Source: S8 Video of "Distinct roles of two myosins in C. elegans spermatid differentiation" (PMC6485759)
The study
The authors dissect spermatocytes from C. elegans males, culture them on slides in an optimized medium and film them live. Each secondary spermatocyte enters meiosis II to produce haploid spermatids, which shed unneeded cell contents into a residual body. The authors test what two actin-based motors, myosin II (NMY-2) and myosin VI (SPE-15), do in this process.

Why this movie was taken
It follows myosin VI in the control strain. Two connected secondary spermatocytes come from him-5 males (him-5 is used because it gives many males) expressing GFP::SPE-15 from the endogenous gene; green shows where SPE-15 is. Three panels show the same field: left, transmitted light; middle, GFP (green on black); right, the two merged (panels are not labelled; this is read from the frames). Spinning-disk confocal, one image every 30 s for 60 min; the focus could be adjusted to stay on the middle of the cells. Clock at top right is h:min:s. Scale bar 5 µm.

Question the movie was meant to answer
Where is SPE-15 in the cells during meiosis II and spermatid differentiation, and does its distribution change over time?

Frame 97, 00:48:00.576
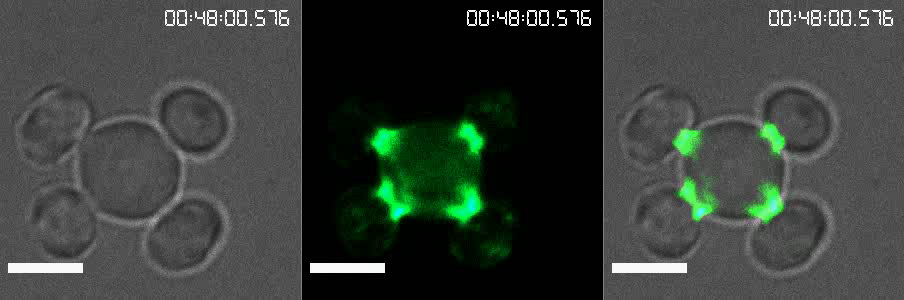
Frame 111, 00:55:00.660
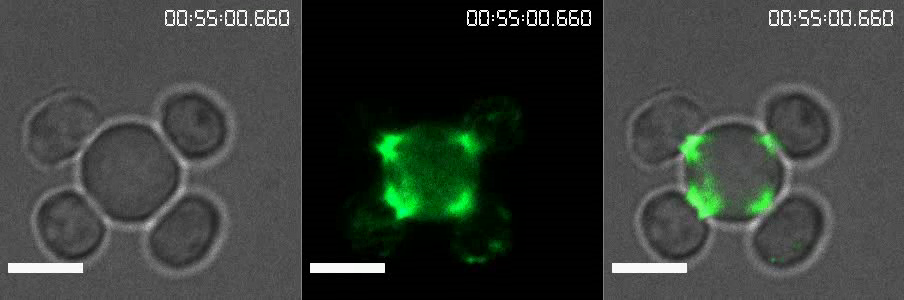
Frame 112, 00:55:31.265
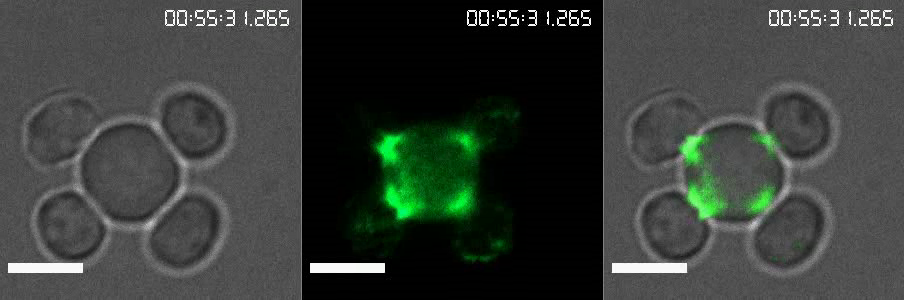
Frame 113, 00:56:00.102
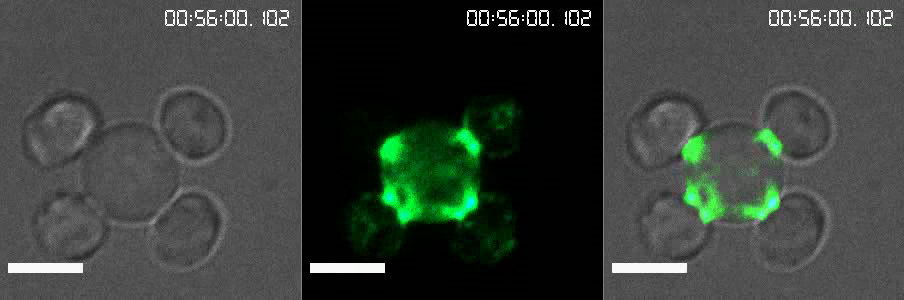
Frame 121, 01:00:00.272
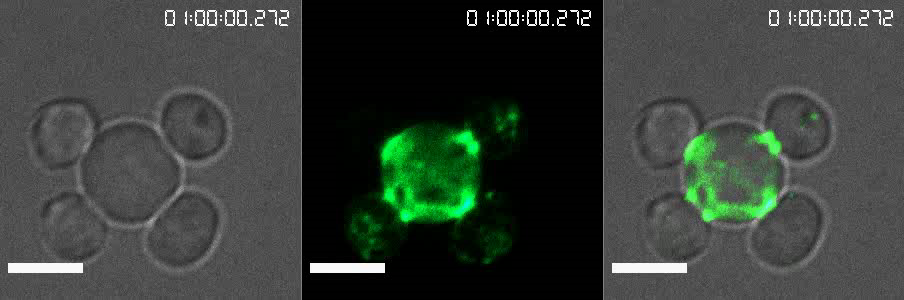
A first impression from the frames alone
An arched SPE-15 strand leaves one collar and becomes a persistent loop around a motor-poor gap. Frames show: a plume near 48 min and an arch near 50.5 min that blurs as focus drifts. After the refocus at 56 min it is a loop with a dark centre, still present at 60 min. Such a discrete, lasting shape does not fit freely diffusing motor. Inference: the loop may be part of the collar ring peeled off and tipped nearly face-on, an actin coat around a vacuole or vesicle, or membrane pulled inward at the sealing neck. An intact ring shed into the residual body would be a specific way of disposing of the constriction machinery. No such clear loop is seen at the other three boundaries in this plane.

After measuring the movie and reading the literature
One myosin VI collar grows a lasting strand
In one of eight sperm-neck collars examined in two control worm cell pairs, a strand of the motor myosin VI stood about one micrometre inside the residual body for over ten minutes and enclosed a small dim pocket, but a single optical plane cannot show whether it is part of the ring, a meshwork, or motor squeezed around an ordinary inclusion.

The test that would settle this, a Z-stack with actin and membrane labels at 45-60 min, is not among the files. The control count is also low: a sustained strand at 1 of 8 collars, in 1 of 2 cell pairs; the second control, S14, gave 0 of 4.

What is seen is solid for that one collar. At the lower left of this movie a second line of GFP::SPE-15 becomes separate from the collar at 48 min, on the residual-body side. It lies 1.25 µm away by 50 min and 1.17-1.32 µm away from 56 to 60 min. Before the focus changed it was present in 10 of 10 frames, against 0 of 30 at the other three collars. After a focus step at 56 min, strand and collar enclose a pocket of about half a square micrometre in 9 of 9 frames.

Several measurements narrow the claim. The arch starts earlier than the first reader said. The pocket is not empty. In the refocused plane other boundaries also give inner peaks (7/9, 6/9 and 2/9 frames), and there are larger pockets and a bar between the two lower collars. The collar was already weakly lobed before 47 min. No refractile body is seen in the gap.

The source paper's figures point to an ordinary reading. A late control residual body labelled for ribosomes has several dark spots (Fig 1E), and one labelled for actin has a round dark spot near one end (S4). SPE-15 is known to spread from the necks late (Fig 4E; S14). Motor filling in around an excluding region near one neck would give a strand and a pocket in section. I put this at about 50%, without knowing what the excluding region is.

A split or tilted part of the ring remains possible (about 20%), because rings are real and stable. An intact ring shed into the residual body is not supported: the collar stays and the spermatids remain apposed to the end. A late pocket in one nmy-2 pair looks similar, but one pair says nothing about cause.

The paper uses this movie only to 30 min (Fig 2F). Twelve of its figures and the passages read do not describe the structure, and my searches found no report. It is a real, unreported detail of one collar with modest interest.

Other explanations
A. Part of the constriction ring split, peeled or tilted: about 20%. FOR: real rings in 3D and in detergent (Fig 5D,E, S15); strand parallel to the collar at a fixed distance; collar already lobed at frames 84-93. AGAINST: collar stays bright and in place; spermatids stay apposed to 60 min, so shedding of an intact ring is not shown; 0 of 4 in S14.

B. Dedicated actin/myosin VI coat on a vesicle, or membrane drawn in at the sealing neck: about 15%. FOR: closed outline, stable 4 min after the refocus. AGAINST: no refractile body; no membrane or actin marker. A small or index-matched vesicle is not excluded.

C. Chance overlap of unrelated patches, or display and compression effects: about 15%. FOR: saturated collar, one plane, other boundaries also positive after refocus. AGAINST: present before the refocus, 10/10 frames at this collar and 0/30 at the other three.

Microtubule bundles that fan from the necks (S1D,E and S3D,E Figs) could be the excluding body in the main explanation; not testable here.

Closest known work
PMC6485759 (source; passages and 12 figures opened) is the nearest: SPE-15/actin neck rings that contract and resist detergent, and late spread into the residual body. Left as new: one collar with a distinct second strand and pocket after 48 min.
PMC8021524 (review, passages opened): repeats the ring model; no later fate in the passages read.
PMC11040104 (passages opened): gonad-level SPE-15, no residual-body detail.
PMC5932465 (not opened, abstract): myosin VI actin cages on damaged mitochondria in cultured cells; different cargo and cell. Residual bodies in control worms have few mitochondria (0-4; Fig 3), so a mitochondrion is possible but untested.
PMC7124960 (not opened, abstract): myosin VI at mouse tubulobulbar complexes.
Kelleher 2000 seen only as a citation.

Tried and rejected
Repeated or frozen frames: rejected. Focus step as sole cause: rejected, strand resolved from frame 97. "Only this boundary": holds before the refocus (other collars 0/30), fails after it. "Motor-free gap": not shown. Intact ring shed: not supported. General feature of control necks: not supported, 1 of 8. My earlier remark that myosin II is probably not needed is withdrawn: one mutant pair, and a looser match. The hole test also picks up mottling in S14 (fraction up to 0.33), so depth alone is not proof.

